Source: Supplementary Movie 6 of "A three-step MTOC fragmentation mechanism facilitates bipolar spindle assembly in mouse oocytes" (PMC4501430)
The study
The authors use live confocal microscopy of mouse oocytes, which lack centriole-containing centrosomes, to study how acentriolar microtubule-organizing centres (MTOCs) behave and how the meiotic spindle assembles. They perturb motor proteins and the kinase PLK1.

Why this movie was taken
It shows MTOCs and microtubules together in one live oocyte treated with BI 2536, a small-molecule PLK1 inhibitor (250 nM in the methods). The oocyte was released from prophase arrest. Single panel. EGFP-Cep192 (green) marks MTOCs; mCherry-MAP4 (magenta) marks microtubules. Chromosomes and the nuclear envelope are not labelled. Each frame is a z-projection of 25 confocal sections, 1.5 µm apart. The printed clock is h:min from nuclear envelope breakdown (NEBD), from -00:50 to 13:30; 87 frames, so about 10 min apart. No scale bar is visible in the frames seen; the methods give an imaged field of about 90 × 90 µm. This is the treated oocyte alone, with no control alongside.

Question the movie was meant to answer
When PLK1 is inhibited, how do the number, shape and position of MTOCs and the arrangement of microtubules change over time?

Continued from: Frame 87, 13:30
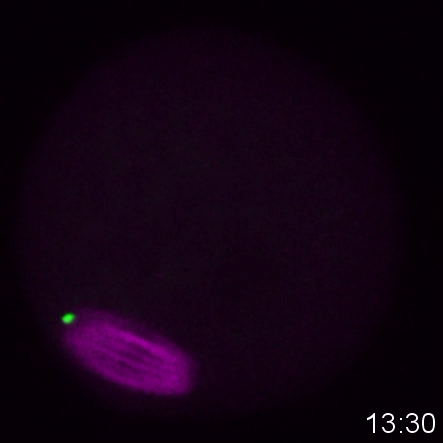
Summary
This mouse oocyte builds an elongated meiotic spindle although its single MTOC never visibly divides. At -00:50, Cep192 marks one compact MTOC, about 4 µm across, at the nuclear edge. The focal slab then drifts, hiding the NEBD interval. By 00:10, MAP4 shows microtubules around the former nuclear region, strongest beside the intact MTOC. The array becomes a one-sided fan (00:40), then a dense mass (01:30) and a spindle-like body (01:50–02:50) reaching about 30 µm. Known spindle activities, such as KIF11 sliding, crosslinking and nucleation near chromosomes, probably do this, but none is labelled.

The spindle moves off centre, turns its MTOC-free end outward by 05:30 and lies side-on to the cortex by 07:20. It then slides along the cell edge until 13:30, staying near 27 µm long after 09:50. The MTOC sits at one end or shoulder. No anaphase-like elongation or polar body appears, consistent with the metaphase I arrest seen with this inhibitor elsewhere (PMC4319955). PLK1 inhibition can also block polar-body extrusion without blocking anaphase (PMC9993042), so stage is unproven.

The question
With BI 2536, the number of resolved MTOCs stays at one whenever Cep192 is in focus (-00:50, 00:10, 01:30, 03:30, 07:20, 13:30). Its shape varies between round, notched and two-lobed (01:50–03:10) but stays continuous. It moves from the nuclear edge to one end of the array, often outside the MAP4-rich region. Microtubules go from a hollow cage to a one-sided fan, then a long array with no Cep192 at its other end.

Companion movies supply the comparison. An untreated oocyte with one MTOC stretches it to about four times its width by 01:00 and breaks it up from about 01:10; here length is only about 1.3 times width at 01:00. In nocodazole the MTOC spreads and dims, but with BI 2536 added it stays compact. This fits a PLK1 requirement for MTOC decondensation and fragmentation. The one-sided fan also appears in that untreated oocyte, so it follows from having one unfragmented MTOC, not from the drug alone. In a companion oocyte given BI 2536, KIF11 gathers at one end until about 04:10 and at both by 04:30, and other work finds PLK1 not absolutely required for bipolarity (PMC4319955). A true second pole here is therefore plausible, but this cell does not show it directly.

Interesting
1. The MTOC appears loosely coupled to the spindle. It runs ahead at 04:30, stands nearly 4 µm off at 11:20 and sits outside one shoulder at 13:30, while the MTOC-free end tapers at times (02:50, 09:50). Pole focusing may not need a large MTOC. Moderately sure; labelling NuMA, pericentrin and chromosomes, or laser-ablating the MTOC, would test this.

2. The spindle travels roughly 40 µm along the cortex between 07:20 and 13:30, mostly with its MTOC-free end leading. A speck at the cell edge stays nearly fixed until 11:30, so in-plane rotation of the oocyte does not explain the earlier part; later it is less well excluded. Cortical actin flow may carry an arrested spindle. However, PLK1 inhibitors prevent the polarised actin cap in other oocytes (PMC9993042), so the cause is uncertain. Actin imaging, cytochalasin and surface beads would help.

3. The MTOC shrinks from about 4 to 2 µm and its summed Cep192 signal falls about threefold. It may compact or lose Cep192; elsewhere BI 2536 lowers γ-tubulin and pericentrin at the poles (PMC4319955). Low confidence, because focus, saturation and bleaching matter; volumetric intensity, FRAP and drug washout would distinguish these.

